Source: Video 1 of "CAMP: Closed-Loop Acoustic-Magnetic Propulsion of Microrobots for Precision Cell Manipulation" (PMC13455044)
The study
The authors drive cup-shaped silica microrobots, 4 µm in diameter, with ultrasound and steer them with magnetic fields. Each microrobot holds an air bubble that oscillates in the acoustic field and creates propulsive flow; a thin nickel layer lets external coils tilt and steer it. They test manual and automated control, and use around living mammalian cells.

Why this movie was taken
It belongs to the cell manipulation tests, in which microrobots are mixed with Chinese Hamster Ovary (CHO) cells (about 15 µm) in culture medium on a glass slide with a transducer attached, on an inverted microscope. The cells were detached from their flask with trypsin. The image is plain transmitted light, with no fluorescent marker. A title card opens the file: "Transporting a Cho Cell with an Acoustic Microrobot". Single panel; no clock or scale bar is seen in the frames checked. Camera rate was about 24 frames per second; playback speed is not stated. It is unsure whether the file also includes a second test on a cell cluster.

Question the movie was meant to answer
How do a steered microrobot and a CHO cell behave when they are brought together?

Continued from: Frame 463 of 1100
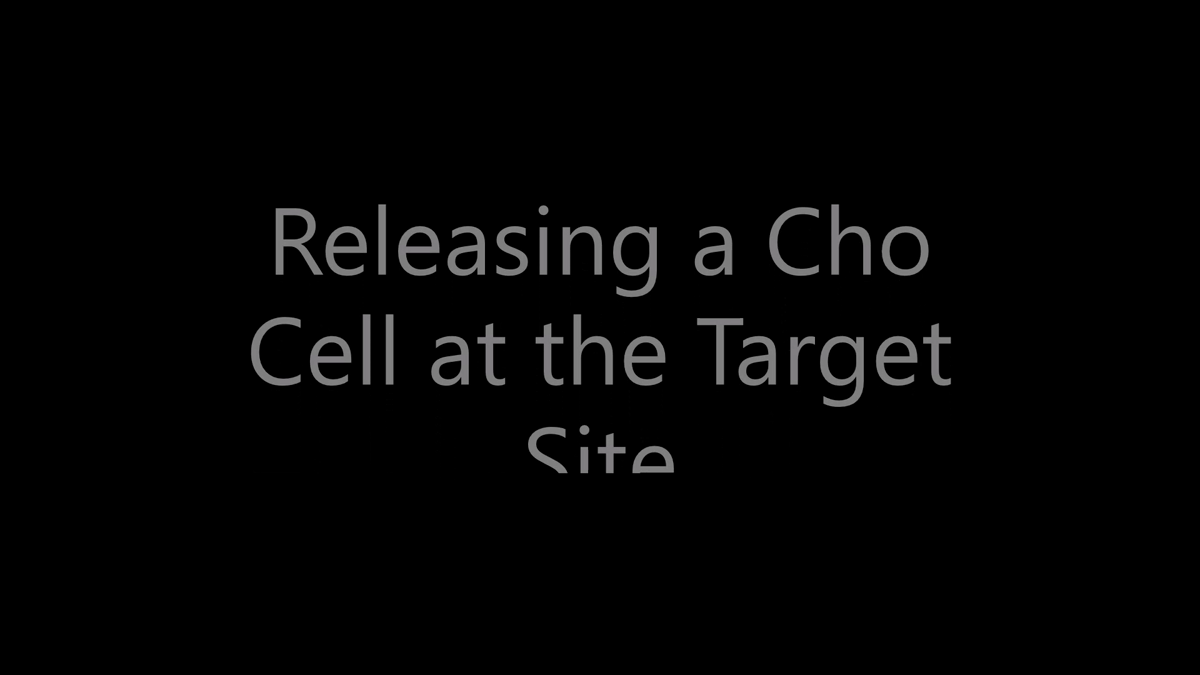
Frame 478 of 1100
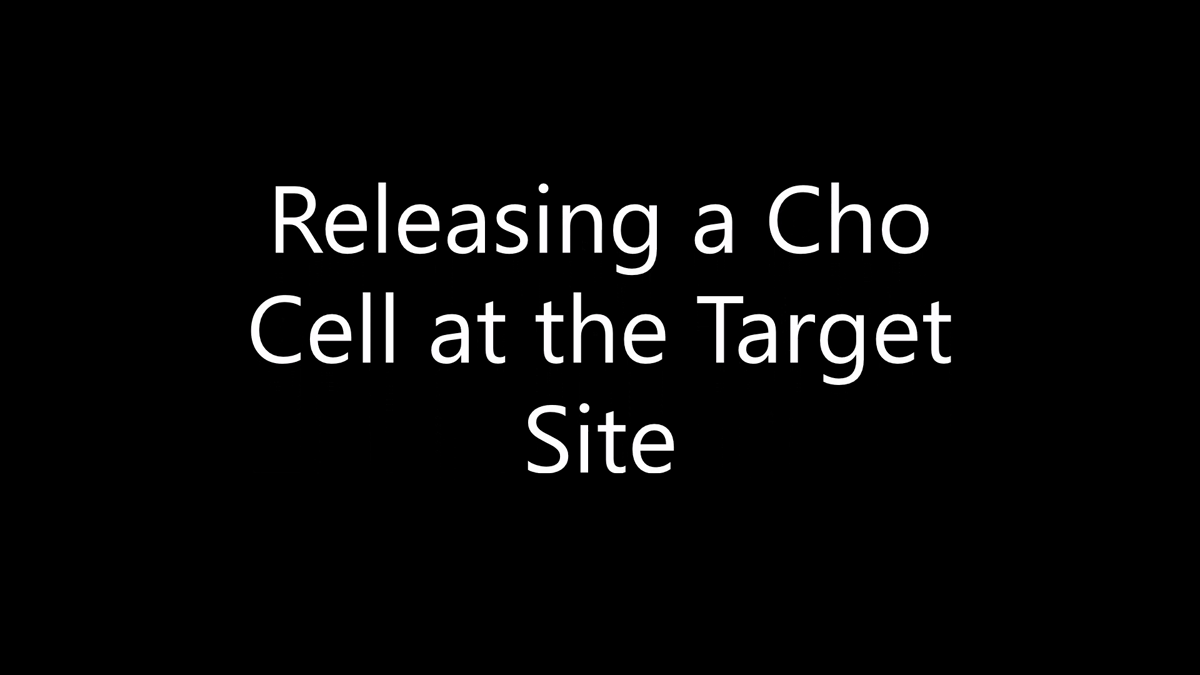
No CHO cell or microrobot is in view, because the release title still fills the frame, so the strength and reversibility of the robot's grip remain untested. The card also leaves open whether the next clip follows the same cell. That matters because membrane contacts in other cells often strengthen over seconds to minutes, so an easy release would mean less if the robot had only just touched a fresh cell than if it had towed it for a long time.

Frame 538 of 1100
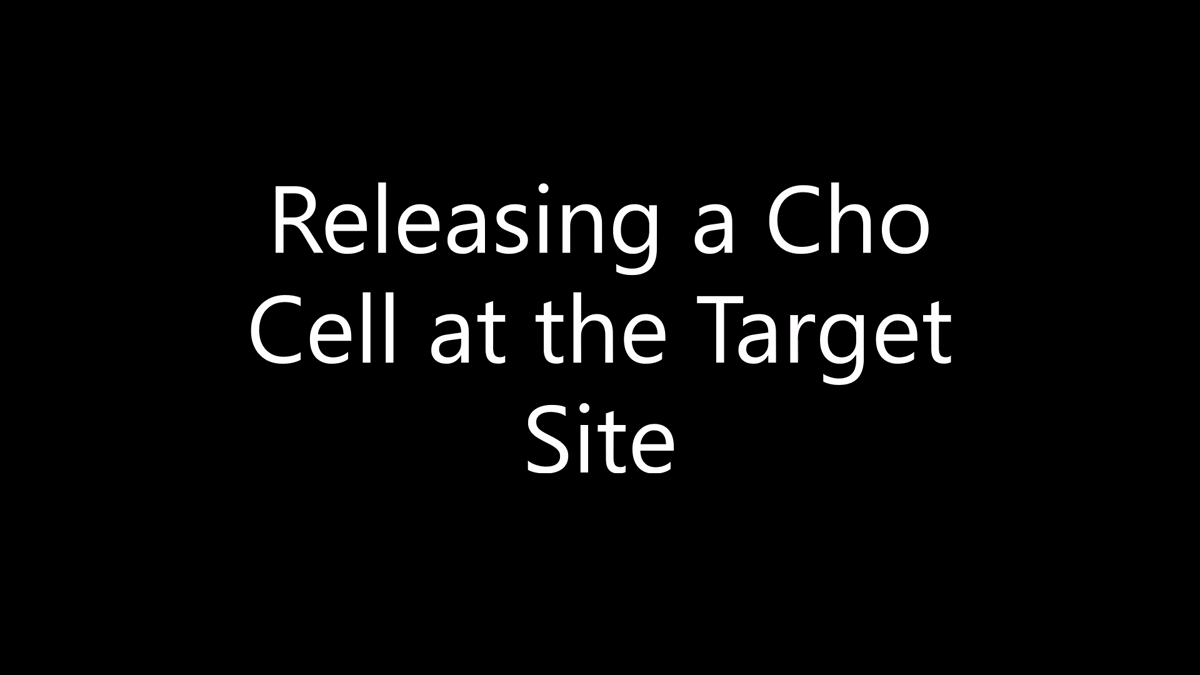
No CHO cell or microrobot has appeared yet, because the release title has not changed, so this interval says nothing about whether the robot's hold on a membrane can be undone. The card's duration is also not contact time: the next clip may begin at any stage of an encounter, so adhesion cannot be assumed to have strengthened meanwhile. When the cell appears, its first outline will matter. A taper or pale neck toward the robot would suggest a grip already under load, whereas a round cell with the robot merely beside it would leave the starting attachment uncertain.

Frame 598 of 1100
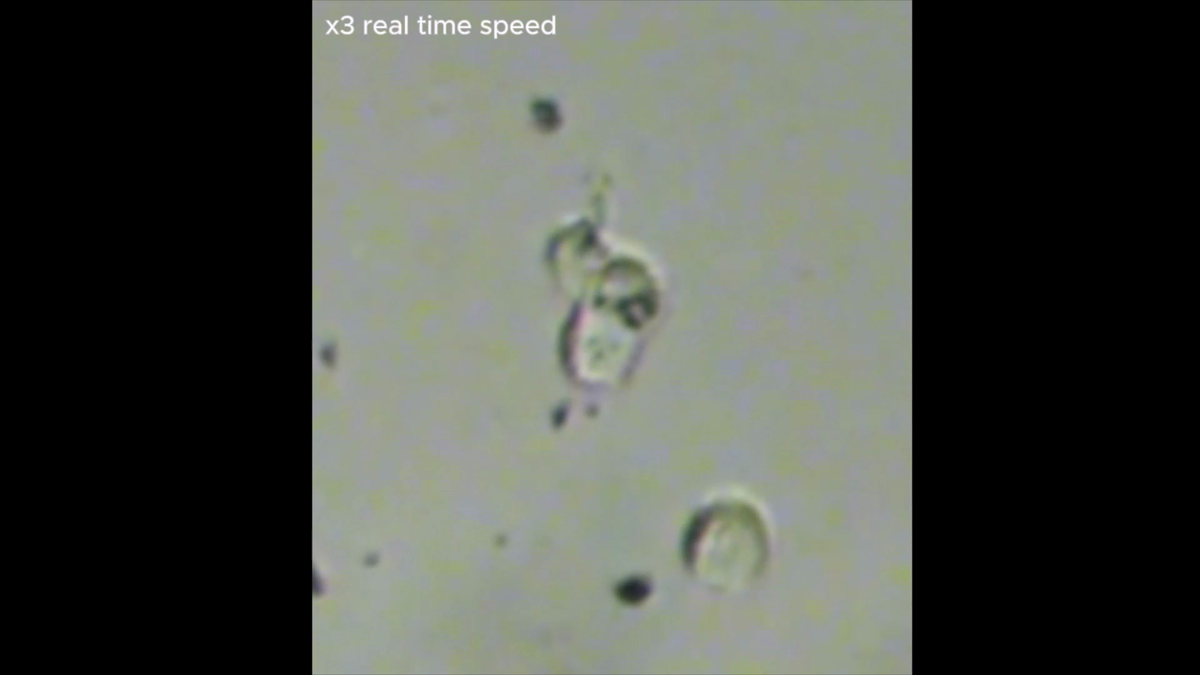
The CHO cell comes off its carrier, so the robot's grip can be broken. The matching cluster and the cell's pose with two flanking dark bodies suggest this is the same cell, still parked. A robot then swings against the second dark body, which is displaced, and carries the cell up and across by more than a cell diameter. Robot and cell next move apart in opposite directions, each by about a quarter of a cell diameter, leaving a gap about one robot wide with no visible neck for roughly a second of real time. The robot returns to the upper flank, backs off without taking the cell, and returns once more, blurred as if at another height. It then darts past the cell, shows beyond its far side, and leaves the field.

The cell stays round, without visible blebs, so separation seems to cost its cortex little. A firm membrane bond should drag the cell after the robot; motion in opposite directions suggests instead that the robot's flow pushed the cell off, over weak, reversible adhesion or acoustic attraction, though a fine tether could go unresolved. After the first parting the cell still shifts by most of its diameter, mainly during the returns. Once the robot is gone it holds still, but for less than a second of real time, so stable placement is unproven. Because the two dark bodies touched, either could be the carrier.

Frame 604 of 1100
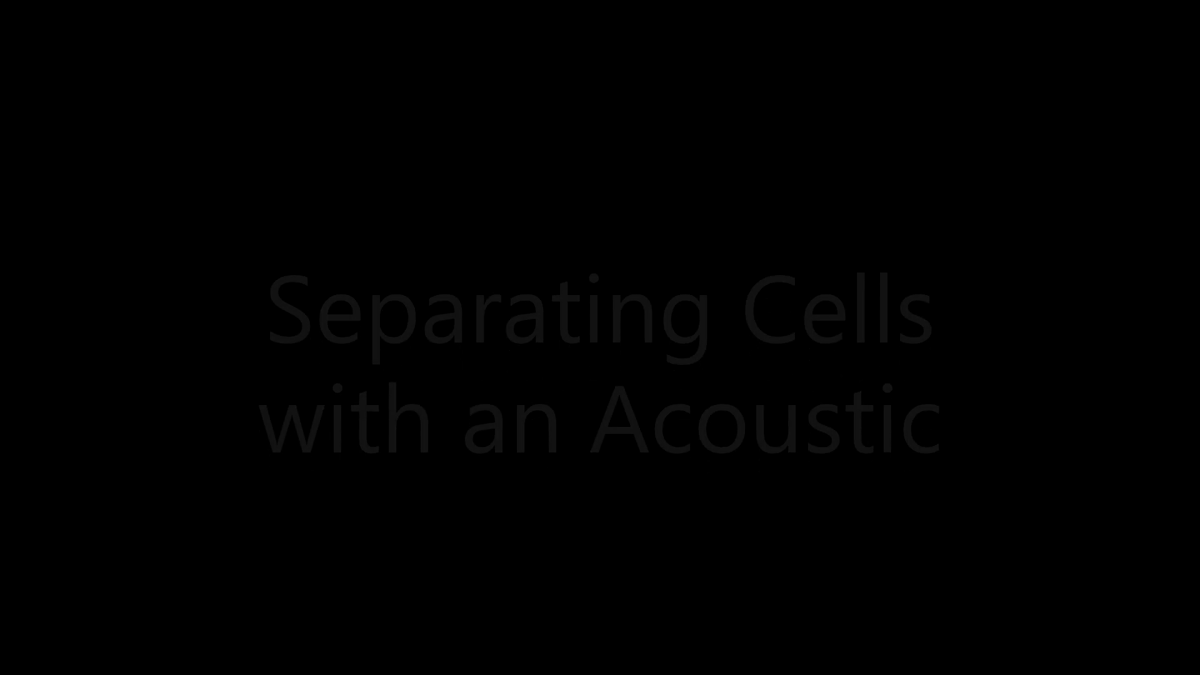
The release clip ended with the CHO cell round and clear of any visible carrier: the nearest dark body stood more than its own width away, with no neck between them. The clip stops there, so whether the cell stays for long where it was left remains untested.

The new title announces separating cells, which moves the question from the robot's grip on a membrane to the bond between cells; no cell is in view yet. CHO cells are known from other work not to make classical cadherins [PMC3514636], so a pair may be held by other trypsin-spared adhesion proteins, sticky debris or DNA from broken cells, or an unfinished division in which a midbody still links two daughters. Weak surface contacts should part quickly into two round cells. A midbody or strong membrane adhesion should instead draw out a thin bridge, or make both cells move together. Separation must also be told apart from cells that merely overlapped in the light path.

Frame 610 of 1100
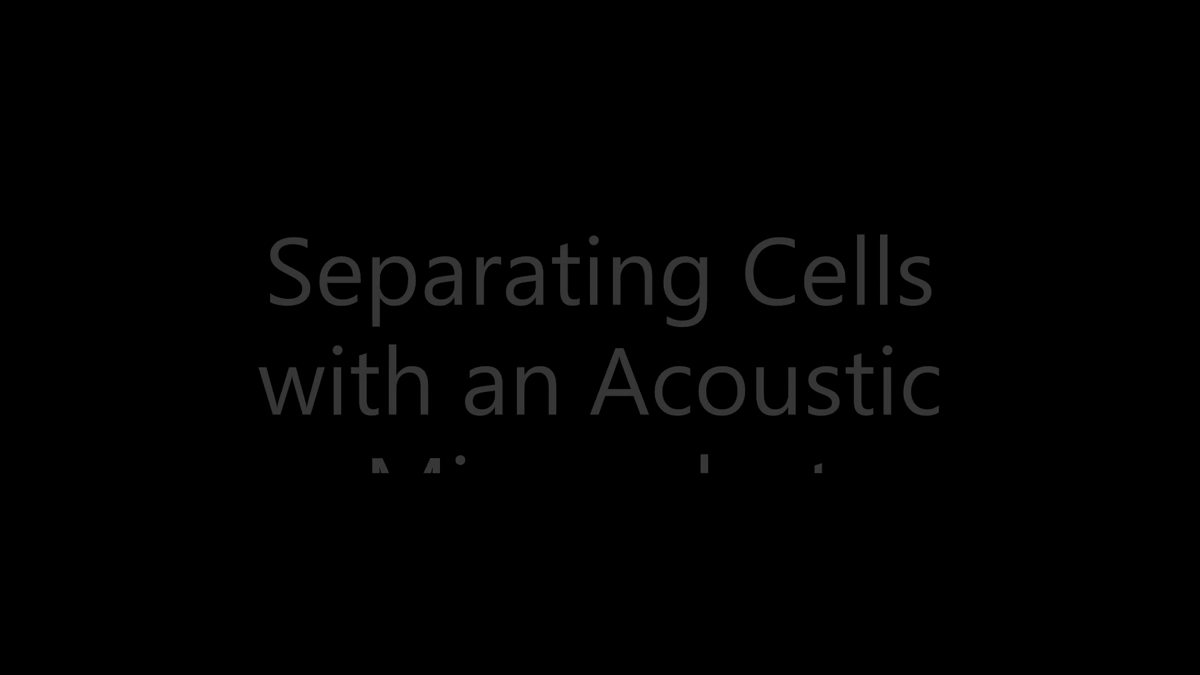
No cell or microrobot is in view, because the separation title is still appearing, so the strength of any cell–cell bond remains untested. The title is starting to name an acoustic microrobot as the agent, which raises the question of what would hold the second cell back.

If the robot pulls one member of a free, equal-sized pair, viscous drag on the trailing cell supplies the only resistance, so the bond should feel roughly half the pull and the pair may simply travel together. A partner anchored to the glass would put nearly the whole pull on the bond. A robot wedged into the cleft could instead push the two cells apart without any anchor. Which cell moves, and where the robot sits, should help tell these apart. The transported cell's earlier departure from its cluster shows only that one weak contact could part.

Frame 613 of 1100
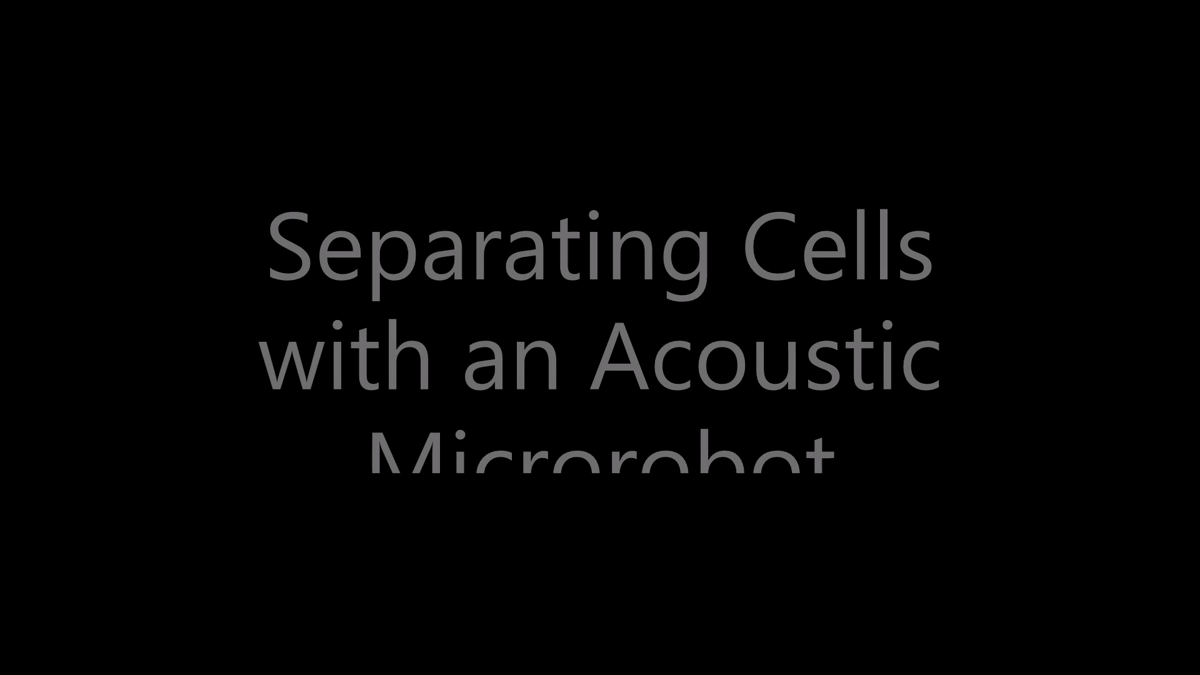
No cell or microrobot is in view, because the separation title is still appearing, so the bond between cells remains untested. The card now names the microrobot as the agent, but it does not show whether the robot pulls, wedges or flushes the cells apart.

The likely force scale suggests what kind of bond could yield. A 15 µm cell moving through watery medium at some tens of micrometres per second should feel only a few to tens of piconewtons of drag, even allowing for the nearby glass. That is comparable to the force that draws membrane tethers in other cells, whereas mature cadherin junctions can resist nanonewtons. If the robot's thrust is of similar size, a quick separation would point to a few weak surface bonds or mere contact, not an established junction.

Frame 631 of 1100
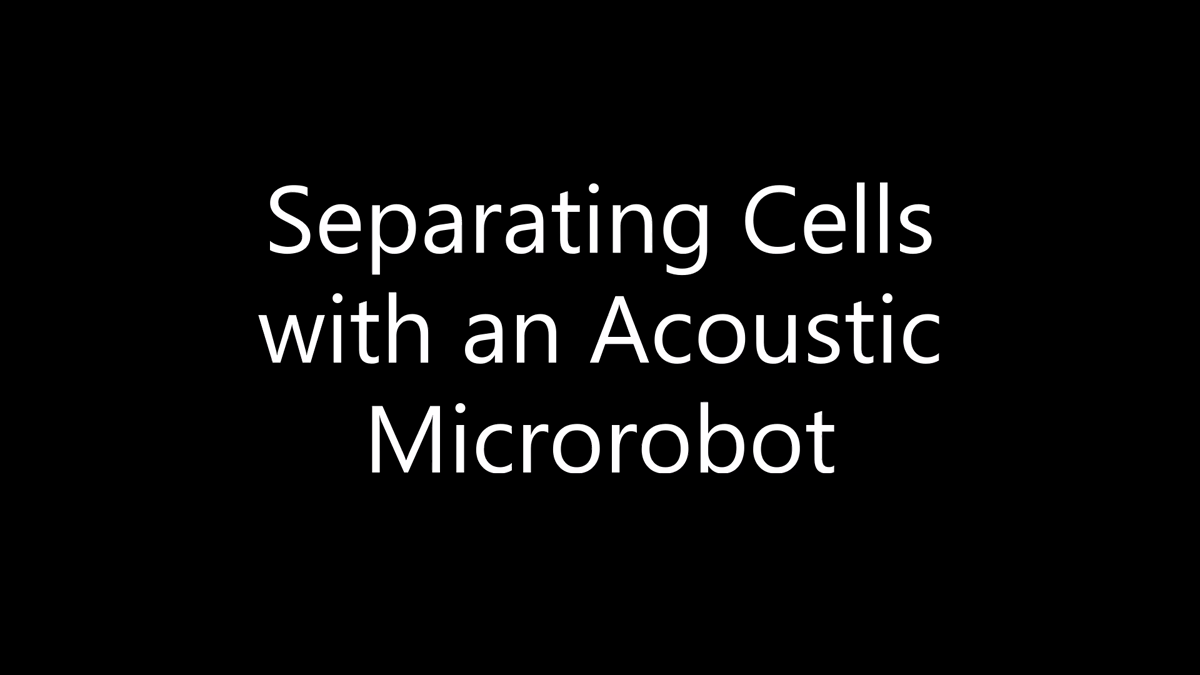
No CHO cell or microrobot is in view, because the separation title has only finished appearing, so the bond between cells remains untested.

When the cells appear, the shape of their shared boundary before any pull should say something about that bond. In other cell pairs, adhesion lowers cortical tension at the contact and lets it widen, so a broad, flat interface with shallow notches at its ends suggests real adhesion, while two round outlines meeting at a point suggest mere touching. After parting, a flattened face that rounds up within seconds would point to an elastic cortex, and one that stays flat to a stiff or damaged cell. Transmitted light can mimic a broad contact when one cell lies partly over another.

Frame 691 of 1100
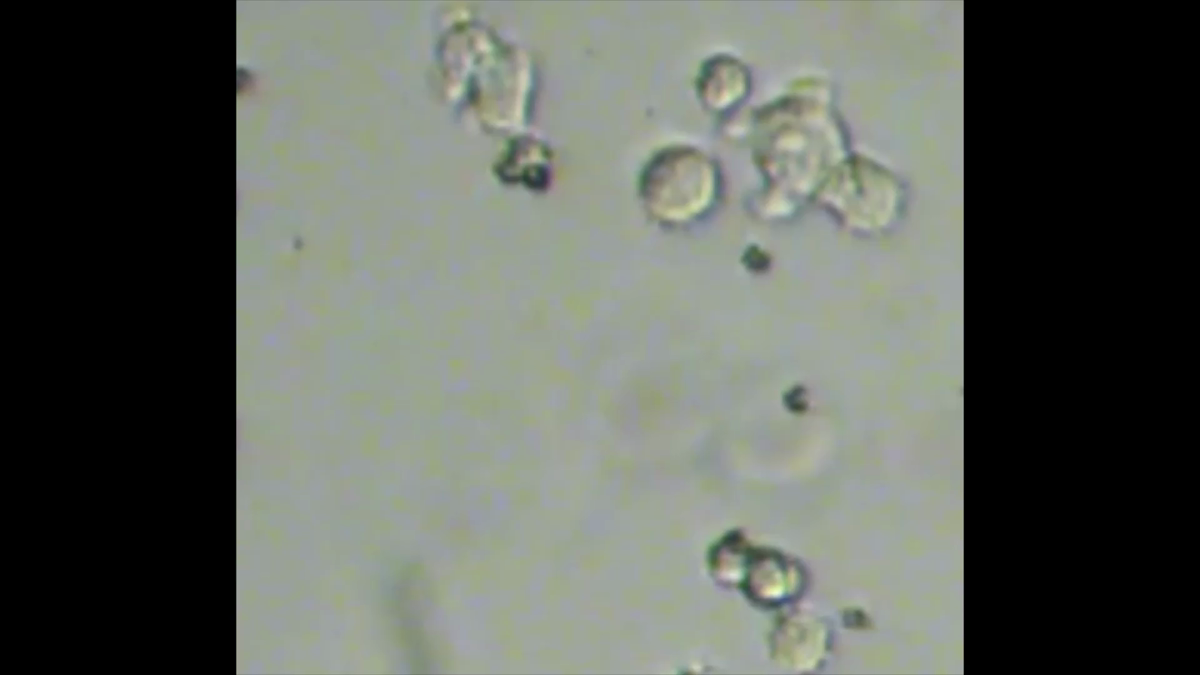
The cells to be separated are now in view in a new field, but with one view of this clip I cannot say whether any contact has been broken. Several groups offer different bonds. The angular pair shares a long side, which by my earlier criterion could mean real adhesion, or overlap. In the larger cluster, a big cell carrying bright rounded lobes meets its neighbour at a short, notched junction, which suggests a weaker hold. A chain of three round bodies touches end to end. The large round cell beside the cluster already has a clear gap, so it was either never attached or has just come away.

The lobes resemble blebs, where membrane lifts off the actin cortex, or attached fragments; with the smaller round bodies, they suggest that some cells are stressed or dying after trypsin. Dark bodies, one with a C-shaped cup profile, stand free, while several crowd a small body below the angular pair, probably robots stuck to a cell or fragment. Which one is being driven is not yet clear.

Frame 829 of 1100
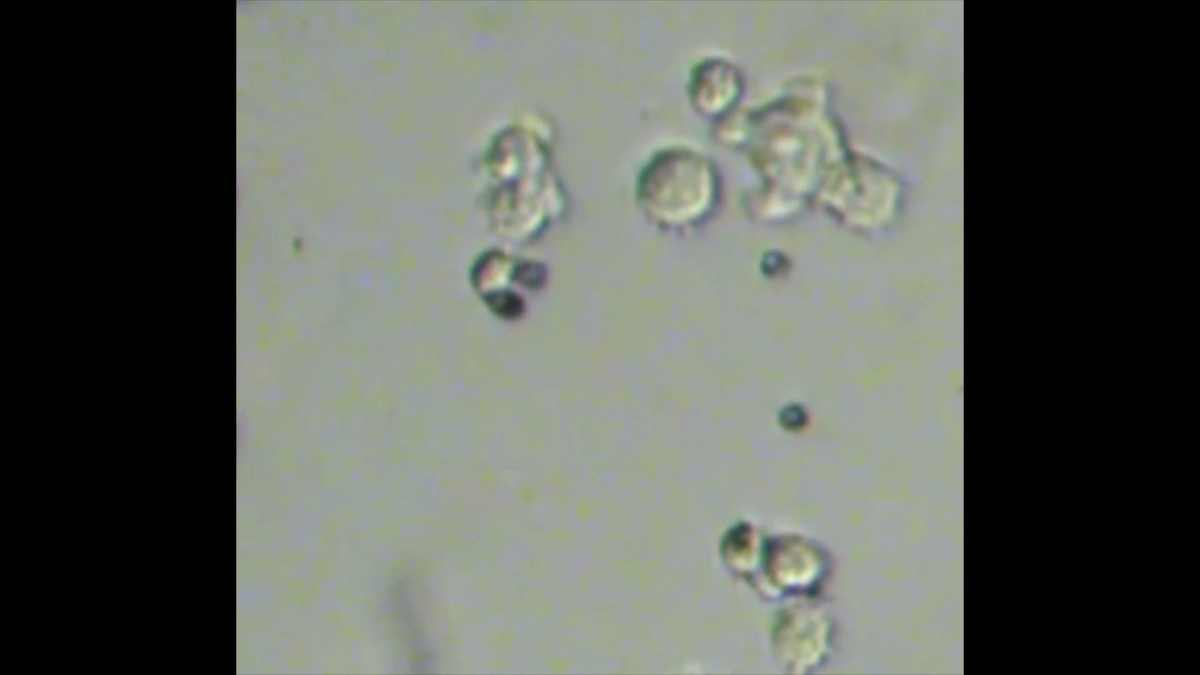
The robot-laden body draws the pair of CHO cells along by a little over one cell diameter, and the pair follows intact, so no cell has yet been separated. The carrier, a small pale cell or fragment holding two cups, shifts little at first, then moves faster away from the pair's starting place. The cells swing from side by side to end to end behind it, then look more compact again, which fits tumbling on a flexible but persistent contact. With little to anchor the trailing pair, the bond may feel only viscous drag. A narrow gap now separates the carrier from the pair, so an unresolved tether, or flow or acoustic attraction, may link them.

Free cups turn from irregular to ring-like profiles as the attached cups reorient, suggesting a shared magnetic tilt. The large round cell and its neighbouring cluster stay put. A defocused body drifted past early, so fluid may move well away from the focal plane; that limits my earlier no-bulk-flow reading to the cells in focus.

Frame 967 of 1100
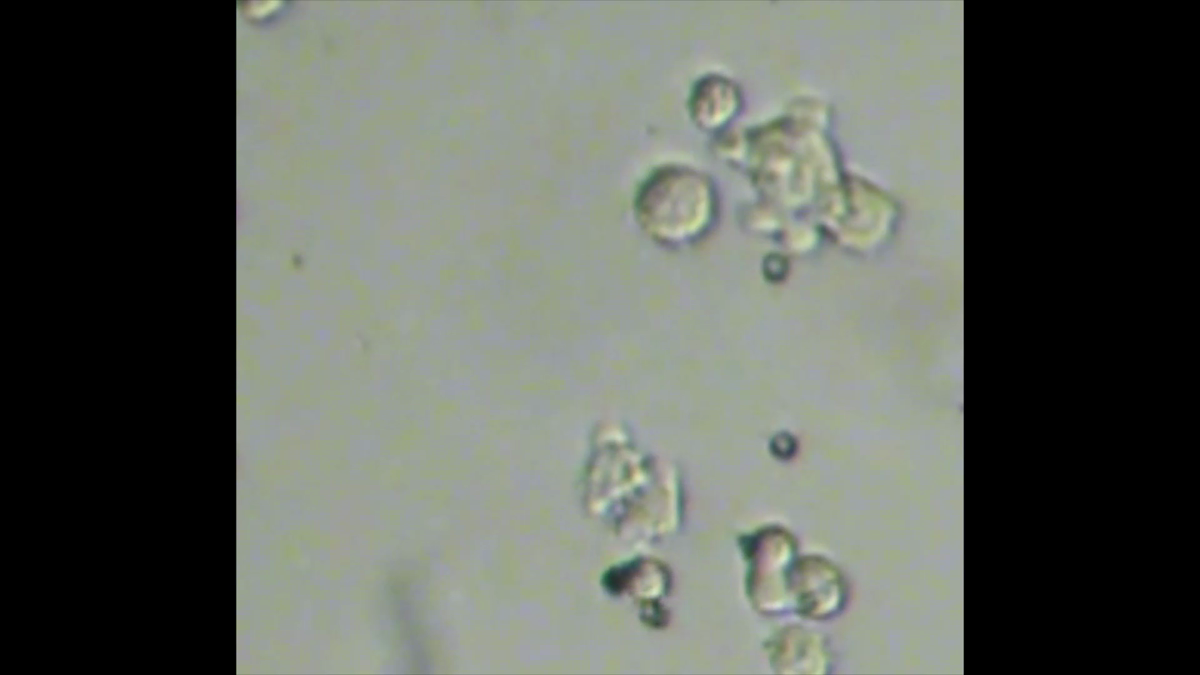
The carrier tows the CHO pair about four cell diameters toward the lower chain, yet the two cells stay together. The cups lead in tandem for most of the way, with the small pale body behind them and the pair last, so pulling remains the best reading. Then the carrier loses one cup: as the inner cup swings round the pale body, the outer one is left about a cup's width behind, and the pale body only brushes it again later. The outer cup had been riding on its neighbour rather than on the cell, so magnetic or bubble-to-bubble attraction may have held it. The large cell, its cluster and a small speck share only a slight common drift.

The narrow gap behind the carrier persists throughout. An unresolved tether or sticky strand fits well, though flow or acoustic attraction could also couple them. The pair reveals a clearer cleft and a straight flank; this fits tumbling, and only partial loosening of the contact is possible.

In the lower chain, the body bearing a cup turns as the cup moves to its edge, suggesting adhesion transmits the cup's torque.

The cluster gains a second pale lobe that grows over one to two seconds of playback and persists while the outlines around it hold their places. That fits a pressure-driven bleb better than a fragment rotating into view, though not decisively.

